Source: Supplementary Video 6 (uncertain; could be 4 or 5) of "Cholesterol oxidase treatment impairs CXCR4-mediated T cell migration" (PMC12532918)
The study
The authors treat human T cells (Jurkat line) with cholesterol oxidase (ChOx), which oxidises membrane cholesterol, and test what this does to CXCR4 and to responses to its ligand CXCL12.

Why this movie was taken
It belongs to a set of single-particle tracking movies comparing untreated and ChOx-treated cells (25 U/mL, 2 h) on coverslips coated with fibronectin alone or fibronectin plus CXCL12. Condition is unsure: Video 6 is ChOx with CXCL12, Video 5 ChOx on fibronectin, Video 4 untreated with CXCL12. Live Jurkat cells lacking endogenous CXCR4 were transfected with CXCR4-AcGFP and sorted for low expression. Green spots are receptor particles; spot intensity is used to estimate receptors per particle. Single panel, TIRF (evanescent depth 90 nm), 100x objective, 37 °C; 500 frames at 10 frames/s, about 50 s. No scale bar or clock is visible in the supplied frames.

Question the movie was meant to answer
How are CXCR4 particles distributed at the membrane, how bright are they, and do they move under this condition?

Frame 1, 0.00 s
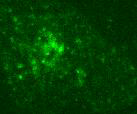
The membrane pressed against the coverslip belongs to a living Jurkat T cell whose only CXCR4 is the AcGFP-tagged version, kept sparse so that receptor particles can be resolved. CXCR4 is a seven-helix receptor that diffuses in the bilayer as monomers, dimers and small nanoclusters. When CXCL12 binds, it signals through Gi to drive adhesion and directed migration. In earlier single-particle work on T cells, CXCL12 shifted CXCR4 toward larger, slower nanoclusters, a step that depends on receptor contacts and cortical actin. Cholesterol sets bilayer packing and can bind the receptor, so oxidising it with ChOx tests whether this organisation needs intact sterol. Which treatment this cell received is uncertain.

At the start, the receptor is unevenly distributed. Many faint, separate spots, probably particles of one or a few receptors, lie scattered across the field, while a few brighter ones suggest more receptors per particle. Much of the signal gathers in an irregular patch curving around a dimmer area, with a smaller group nearby. That patch could be crowded receptors, membrane lying closer to the glass, or receptor-loaded vesicles just beneath it, since the evanescent field reaches about 90 nm. Mobility cannot be judged yet, and compression makes the faintest spots unreliable.

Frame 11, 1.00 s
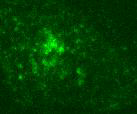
CXCR4 at this contact now separates into a steady and a changeable fraction. Over one second the large patch keeps its curved outline around the dim area, the smaller elongated group stays put, and two discrete particles just beyond that group hold their positions while their brightness fluctuates. Mobile CXCR4 on T cells has a median diffusion coefficient near 0.017 µm²/s at rest and 0.007 µm²/s with CXCL12 (PMC9315926), so a receptor would typically wander only 0.17-0.26 µm in this time, about the width of one spot. Holding still for one second therefore only hints at confinement by cortical actin, attachment to the substrate or residence in a docked vesicle.

The patch's persistence is weaker evidence, because receptors could exchange through a fixed area of close membrane contact without changing its outline. Its internal grain does vary, but not in any consistent direction. Many of the faint spots outside it do not recur in the same place, which fits diffusing receptors, although blinking and compression could also make them vanish. Neither the steady nor the changeable fraction identifies the treatment.

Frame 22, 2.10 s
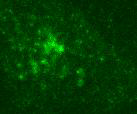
The CXCR4 patch is not one stable structure: its lower arm reorganises while its upper mass holds. At 1.0 s that arm formed a broad arc beneath the dim area. Over the next second the arc fades and narrows to a faint strand, leaving a compact bright spot at its outer end that is clear from about 1.6 s. Bleaching or a focus change should also have dimmed the neighbouring upper mass, so a local cause is more likely.

Probably this stretch of membrane lifted slightly from the glass, or a receptor-loaded endosome or tubule beneath it changed shape or moved deeper; withdrawal by 90 nm cuts excitation to roughly a third. Receptors diffusing sideways could contribute. The remaining spot could be a confined cluster or a docked vesicle, so its brightness cannot be read simply as receptor number.

The two particles beside the patch still hold position after two seconds, strengthening the case for confinement, whereas most faint spots still cannot be matched between times.

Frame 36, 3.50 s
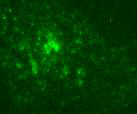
CXCR4 in the patch keeps rearranging on a one-second scale while receptor particles a short distance away stay fixed. The patch's outer lobe, at its far end when the interval began, pulls in toward the patch's centre: most of the shift comes between about 2.1 and 2.8 s, when the separate lobe merges with the main mass, and its outer edge creeps in further until 3.5 s, by which time the place it occupied has lost about half its signal. The paired particles beyond the elongated group hold position, so this is not drift of the whole cell. A receptor-loaded endosome or tubule changing shape under the membrane, or a shrinking zone of close contact, would probably do this; independent receptor diffusion would more likely blur the lobe than move it as a unit.

The compact spot left by the lower arm dims, reappears weakly at 2.6 s and is no longer distinct from 2.8 s, so it was at most briefly confined or docked. With no visible outward spread of signal, fusion is unsupported; departure from the evanescent field, dispersal or bleaching all remain possible. The smaller elongated group endures, consistent with a more stably held pool.

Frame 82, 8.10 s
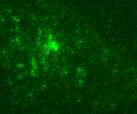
CXCR4 in the patch condenses into one focus as its two inner limbs close together. At 5.0 s the patch still has two limbs, with a dimmer gap between them; from 5.8 s the gap fills in, and by 7.3-8.1 s a compact bright mass sits on the side away from the elongated group, leaving the nearer limb only slightly dimmer but grainy. The outer lobe that pulled in earlier does not come back. A receptor-loaded endosome or tubule rounding up beneath the membrane would fit, as would the contact zone tightening under the focus. The brighter focus argues against bleaching alone, but does not show that receptors joined into larger oligomers.

Around it, the elongated group, the pair beyond it and a double spot on the opposite side of the core keep their places for the whole 4.6 s. A mobile CXCR4 particle would typically travel about 0.4-0.6 µm in that time at published rates (PMC9315926), at least twice a spot's width, so confinement is now reasonably supported. Separately, a very small isolated particle switches on at about 5.8 s and stays put, probably a receptor arriving at a trap, recovering from a dark state or coming close to the glass.

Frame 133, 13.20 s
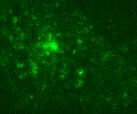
CXCR4 has stopped condensing and now sits in a persistent core: the bright focus holds its place for these five seconds while its margin keeps fluctuating. The faint fringe that arches away from the focus weakens at about 9 s and recovers only slightly from 10 s, and the outer lobe lost at 2-4 s shows no return, so that withdrawal looks lasting so far. A tethered endosomal cluster with mobile edges, or a stable close-contact zone with a flickering rim, would both fit. The focus is bright enough to reach the display limit in some frames, so its steady appearance cannot exclude modest bleaching; the pool as a whole gives somewhat less signal than at 5 s.

The pair, the elongated group and the double spot across the core remain in place while their brightness rises and falls. At published CXCR4 rates a mobile particle would travel roughly 0.6-0.9 µm in 13 s (PMC9315926), whereas the pair moves by well under a spot's width, so long-lived confinement is the better explanation. Immobilised CXCL12 could contribute if present, but this stability alone does not show ligand binding or a ChOx effect.

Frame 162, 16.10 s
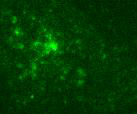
CXCR4 gathers into a new compact particle well outside the core, the main event of these three seconds. A diffuse patch of receptor signal brightens off the core's flank from about 13 s; between 15.5 and 16.0 s it fades while a compact spot rises a short way off to two or three times its former brightness, beside a faint particle that was already there. The summed signal of this area barely changes during the half-second switch, so redistribution fits better than new receptor arriving: probably a receptor-loaded vesicle or tubule balling up as it docks, or receptors collecting at a trap. Free diffusion alone would spread the patch, not focus it.

The core keeps its focus, but its fringe on the side facing this new particle brightens abruptly at about 14.4 s and stays brighter. That could be membrane settling closer to the glass or an endosome moving up beneath it. A thin strand from the core toward the elongated group shows only at 16.1 s and is not above noise, so no link between them is supported.

The pair, the elongated group and the double spot across the core hold their places, which again fits confinement.

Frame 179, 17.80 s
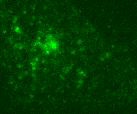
CXCR4 keeps its main core in place, and the particle that formed near 16 s now looks real. It stays compact for the whole 1.7 s, gains a little more signal, and settles within a fraction of its own width. It probably reflects receptors held together in a confined nanocluster or a docked vesicle; a small approach toward the glass would also brighten it, so receptor number remains open. A smaller particle just beyond it, visible since the start, does not change, so the gain is local.

The core's brighter side fringe persists, now as small separate spots, while nothing bridges the gap from the core to the elongated group. Within the group, a small spot emerges at the end nearest the core by 16.7 s and lasts to 17.8 s, while the opposite end thins. Receptors may be redistributing inside this pool, or its underlying membrane may be tilting.

The pair beyond the group and the double spot across the core keep the same places, so neither merges nor leaves.

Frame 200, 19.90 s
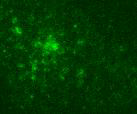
CXCR4 stays in its confined pools, but receptors within them keep rearranging. The particle that formed near 16 s, compact at 17.8 s, stretches into a short streak pointing away from its smaller outer neighbour by 18.8 s and is still elongated at 19.9 s, with its bright end in place. Probably two emitters closer than the optical resolution are sharing the signal, or a docked receptor-loaded vesicle is elongating or shifting; separation of a cluster into two is not demonstrated. The double spot across the core flickers but persists, which supports confinement.

The elongated group also stays anchored. A small spot at the end away from the core is present from 18.2 s and clear at 19.9 s, so the earlier thinning there was reversible rather than a one-way redistribution. The core's focus dims by several per cent from about 19 s while the streak does not, so a change at the core, not a loss of focus across the contact, is the likelier cause.

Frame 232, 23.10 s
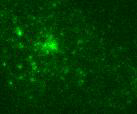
CXCR4 shows its first lasting loss from the elongated group: at about 22 s the group drops by roughly a quarter within half a second and stays dimmer, mostly because its end away from the core thins. Neighbouring particles do not dim with it, so part of this pool probably lifted from the glass, dispersed or bleached. The rest keeps its place, as does the pair beyond it, present since the start. A fainter particle farther out flickers at one site from 20.4 s and is clear at 23.1 s. Repeated recovery at fixed sites favours held receptors or docked vesicles whose emission fluctuates, although exchange at a trapping site could look the same.

The particle that formed near 16 s stays a bright streak, and its intensity now shifts toward the end away from its smaller outer neighbour, moving its centre by less than a spot's width. It does not split, which fits unresolved emitters trading brightness or a tethered vesicle creeping along.

The core regains its brightness by 20.5-21 s, so its earlier dimming was not lasting receptor loss. Across from it, the double spot keeps both members in place.

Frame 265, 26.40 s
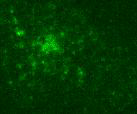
CXCR4 in the core is loosening: the pool stays anchored, but its compact bright centre gives way to a broader, more even patch. The focus is still sharp at 24.2 s, spreads into a triangular area by 24.8-25.3 s and by 26.4 s has lost about a quarter of its peak, while the signal summed over the pool hardly falls. Bleaching would lower the whole pool, so receptor-loaded membrane beneath the surface is probably flattening or rearranging, or the close contact is becoming more even. Defocus is less likely because small neighbouring particles remain sharp. Reversible packing now fits better than lasting condensation.

The particle that formed near 16 s rounds up by 25.3 s, slightly closer to the core than before, then elongates across its former axis by 26.4 s. That change of direction fits several unresolved emitters or a shifting tethered vesicle better than two fixed emitters alone. Beside the core, on the side away from the elongated group, receptor signal appears as a short streak at about 23.7 s and becomes a compact spot by 25.3 s, suggesting a trapping site. The double spot across the core dims slowly in place.

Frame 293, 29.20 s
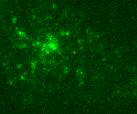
CXCR4 in the core has repacked, confirming that its loosening was reversible. The pool's peak is lowest around 27 s, then a compact focus re-forms and is strongest at 28.7-29.2 s, regaining most of its former height at nearly the same place. Recovery in place argues against bleaching. Probably receptor-loaded membrane is reshaping beneath the contact, or one part is pressing closer to the glass, so the brightness cannot be read as new oligomers. Receptors in the side fringe stand out as small spots by 28.3 s that remain attached to the core, perhaps sub-pools of one endosomal cluster.

The site beside the core, on the side away from the elongated group, now holds two emitters. A second spot, farther from the core, is distinct by 27.8 s, and both are visible at 28.7 and 29.2 s. Because they shine side by side, neighbouring traps or docked vesicles fit this better than one receptor travelling outward.

The particle that formed near 16 s turns oblique again and has come to rest about one spot's width from where it first condensed, so it is held only loosely, creeping over some ten seconds. Its smaller outer neighbour has not moved.

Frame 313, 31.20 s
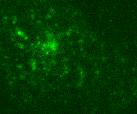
CXCR4 beside the core loses one of its two held emitters: the inner one, brightest at about 29.0-29.2 s, is gone by 29.8 s, while the outer one stays bright and holds its place to 31.2 s. Dispersal, bleaching or withdrawal of the inner spot would each do this; a jump into the outer site cannot be excluded, but the outer spot was already there and does not gain. This supports two separate trapping sites.

The core eases back from its 29 s peak and keeps one focus in nearly the same place, with only small fluctuations, so no further loosening is established. Its side fringe breaks into small separate spots from 30.2 s, probably sub-pools that stand out when the signal between them weakens.

The particle that formed near 16 s stays anchored and oblique; a faint spot at its core-facing end stands out at 31.2 s, too briefly to show splitting. Across the core, the double spot forms a faint continuous strand by 31.2 s, so its two members may share one membrane compartment.

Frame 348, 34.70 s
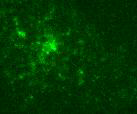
CXCR4 in the core regains a stronger focus while its fringe extends toward the elongated group. The focus builds from about 32.4 s to its brightest near 34.7 s, and a weak arm grows from the group-facing margin from 33.0-33.5 s, gaining about a quarter in brightness by 34.5 s. The arm follows the path of the lower arm lost around 2 s, so membrane or an endosomal tubule may be re-entering the evanescent field there. The group dims briefly at 34.4-34.7 s, but no transfer of receptors between them can be traced.

The particle that formed near 16 s keeps its oblique shape and position without splitting, supporting a tethered vesicle or unresolved emitters. Its smaller outer neighbour is weak by 34.7 s but still at its old site. The emitter beside the core, on the side away from the group, also holds its place.

Across the core, the strand breaks into two spots by 32.4 s, and both are visible at 34.7 s. Neighbouring confined pools therefore fit better than one shared compartment. Beyond the core on its far side, a faint patch has begun to brighten.

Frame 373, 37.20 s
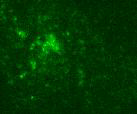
CXCR4 in the core is loosening again. Its focus fades steadily from 35.1 s and by 37 s has lost about a fifth of its peak, while the brightly filled area grows and the summed signal stays the same, leaving a broader, grainy triangle at 36.8-37.2 s. As before, receptor-loaded membrane reshaping near the glass probably explains this better than breakdown of receptor oligomers or bleaching. Separate spots in the side fringe are clear at 37.2 s, supporting sub-pools that stand out when the signal between them weakens.

The group-facing arm thins after 36.0 s, while the group recovers by 35.2 s and keeps a compact rod shape in place. No receptor signal is seen travelling between them, so the group's brief dimming was reversible and independent axial movements suffice.

The particle that formed near 16 s dims by roughly a sixth without leaving its site or changing shape. The farther member of the pair beyond the group brightens slightly and trails a short extension toward the group, so a second emitter or site probably lies close beside it.

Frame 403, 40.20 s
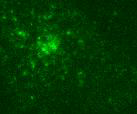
CXCR4 escapes one holding site and is caught at the next: between about 38.4 and 40 s the farther member of the pair fades where it had sat since the start, while a spot about one spot's width (roughly 0.3 µm) nearer the group brightens to replace it. The two change reciprocally and intermediate positions appear around 39 s, so a short hop between neighbouring traps fits well, although one emitter fading as its neighbour lights up would look similar. The nearer member of the pair does not move, which rules out drift.

The core repacks and then spreads its weight over two foci. A weak focus returns by 38.2 s, the pool draws out into an oblique band by 39.2 s, and by 39.7-40.2 s a second focus sits on its group-facing side. Receptor-loaded membrane or tethered endosomes tilting near the glass would probably do this; uniform bleaching or defocus would not move brightness within the pool.

Beside the core, on the side away from the group, the held emitter peaks at 38.2 s, dims by about a third and partly recovers in place by 40.2 s, supporting a trapping site. The particle that formed near 16 s stays anchored.

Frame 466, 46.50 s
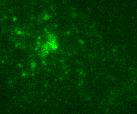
CXCR4 in the core settles into a bent pool with one dominant focus, so the two foci at 40.2 s were transient. They join into an oblique band by 41.2 s, even out by 42.3 s, then the focus re-forms on the side away from the group from 43.5-44.4 s. An arm reaches toward the group at 43.4-45.4 s and weakens by 46.5 s. Receptor-loaded membrane or tethered endosomes tilting near the glass still fits best.

The pair's farther member stays at the site it reached at 40 s. It is bright at 41.2-42.3 s, dims by about a third around 44 s and recovers from 45 s, favouring a trapped emitter over continued hopping. Beside the core, the single emitter left from 29.8 s persists throughout.

A very small isolated particle, held at one place since it switched on near 5.8 s, disappears in one step at 42.0 s. On and off in single steps is what one or a few fluorophores would do, so this is the best candidate here for a particle of very few receptors. On the core's far side, a patch that has brightened slowly since about 31 s becomes one of the clearer small pools, probably receptors accumulating or membrane approaching the glass.

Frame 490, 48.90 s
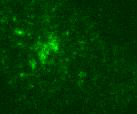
CXCR4 in the core fills the arm facing the elongated group. The dominant focus is strongest at 47.2-47.5 s; the arm then brightens from 47.7 s, most steeply at 48.0-48.3 s, becoming by 48.9 s a second lobe over half again as bright as before, while the focus weakens. This is the strongest return along that path since the lower arm was lost, and probably reflects tethered endosomes or receptor-loaded membrane approaching the glass there while lifting slightly at the focus. A dark gap still separates the lobe from the group, whose brightness does not change, so receptor transfer remains unshown.

The particle that formed near 16 s regains intensity in place, so its earlier weakening was not permanent bleaching. The pair's farther member brightens at 46.9-47.3 s and shifts back part of the way toward its first site by 48.5 s, which fits two neighbouring traps. The far-side patch, which had been growing, loses about a third of its signal from 48 s, while the emitter beside the core persists.

As the recording nears its end, most bright CXCR4 remains in anchored but internally restless pools; this alone cannot identify the treatment.

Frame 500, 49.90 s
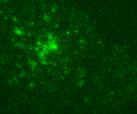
CXCR4 in the core keeps its new arm while the focus recovers. The focus away from the group strengthens from 49.4 s and dominates by 49.7-49.9 s, yet the group-facing lobe loses only about a tenth of its peak signal and remains far brighter than before 47.7 s. The weight shifts back only in part, so the lobe outlasts the second in which it formed and its later fate is unknown. Partial recovery of the focus favours receptor-loaded membrane or tethered endosomes tilting near the glass over lasting receptor transfer, and the gap to the group remains.

The group becomes a little more diffuse without a measurable loss of signal. The pair's farther member fades after 49.4 s; without later frames, bleaching, a further hop and axial withdrawal cannot be separated. The particle that formed near 16 s turns oblique again in place, and the emitter beside the core persists at its site.

Over 50 s, most bright CXCR4 stays confined or moves by no more than about one spot's width, but neither its receptor number nor the treatment can be read from this alone.

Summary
CXCR4 diffuses in the T-cell membrane as single receptors and small nanoclusters; ligand, cortical actin and membrane sterol can alter its grouping and mobility. Here AcGFP reports receptors near the glass, on the surface or in vesicles just beneath it.

At 0 s, CXCR4 forms an arch-shaped patch, smaller groups and many faint particles. The arch loses its lower arm around 2 s, its outer lobe pulls in at 2-4 s, and the rest condenses by 8 s into an anchored core. The core loosens and repacks twice clearly (24-29 and 35-45 s, with a brief two-focus stage near 40 s) with little change in summed signal, then brightens an arm toward the elongated group from 48 s, which is still present at the end. These changes probably reflect tethered endosomes or receptor-loaded membrane moving near the glass.

Outside the core, a diffuse patch of receptor signal gathers into a bright particle at 15.5-16.0 s; it creeps about one spot's width by 29 s and stays to the end. The elongated group keeps its place but loses about a quarter of its signal at 22 s. Of the pair beyond it, one member holds still for 50 s and the other hops to a neighbouring site at 38-40 s.

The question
Distribution is clear: a dominant core, smaller pools and scattered faint particles. Brightness can only be ranked, because display saturation, compression, axial movement and the lack of a single-AcGFP reference prevent counting. One small particle that switches on at 5.8 s and off at 42.0 s in single steps is the best candidate for very few receptors.

Mobility is low. About half of the detected spots are found again at the same place one second later, and a quarter to a third after 30 s, against 3-4% by chance. At published medians of 0.017 µm²/s at rest or 0.007 µm²/s with CXCL12 (PMC9315926), a mobile particle would cover more than 1 µm in 50 s, while several here move less than one spot's width. Steady small particles lose roughly half their signal over the movie, but the core's total stays flat after 20 s, so exchange or axial supply probably offsets bleaching.

Among the paper's other tracking movies, two show receptors spread evenly over the contact, with only 14-17% of spots recurring after one second; the third has bright central pools and 47% recurrence, like this one. If the files follow the paper's order, the even pair are the fibronectin-only cells and this movie fills the slot of Video 4 (untreated, CXCL12), with the similar one as Video 6 (ChOx, CXCL12). Bright, slow pools would then go with CXCL12. This rests on file order and one cell per condition, so no ChOx effect can be assigned.

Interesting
1. The core's arm at 48-50 s ends at the place where the lower arm left a bright spot at 2 s. A persistent endosomal tubule or membrane fold may repeatedly enter the evanescent field. Confidence is moderate for the recurrence and low for its identity. Two-depth TIRF with membrane and endosome markers would test it.

2. A diffuse patch collapses into one bright particle within about half a second at 15.5-16.0 s, with little change in the area's total signal. It could be a tubule balling up as it docks or a nanocluster collecting at a trap. Confidence is high for the event and low for the cause. Tracking in uncompressed frames with a pH-sensitive extracellular CXCR4 tag and an endosome marker would separate surface receptors from acidic vesicles.

3. One member of the pair exchanges between two sites about 0.3 µm apart at 38-40 s and moves partly back at 46-49 s. Hopping between neighbouring traps would explain this, as would two emitters alternating. Confidence is moderate that two sites exist and low that one receptor cluster hops. Sparse labelling with a brighter dye, before and after actin disruption, would distinguish them.

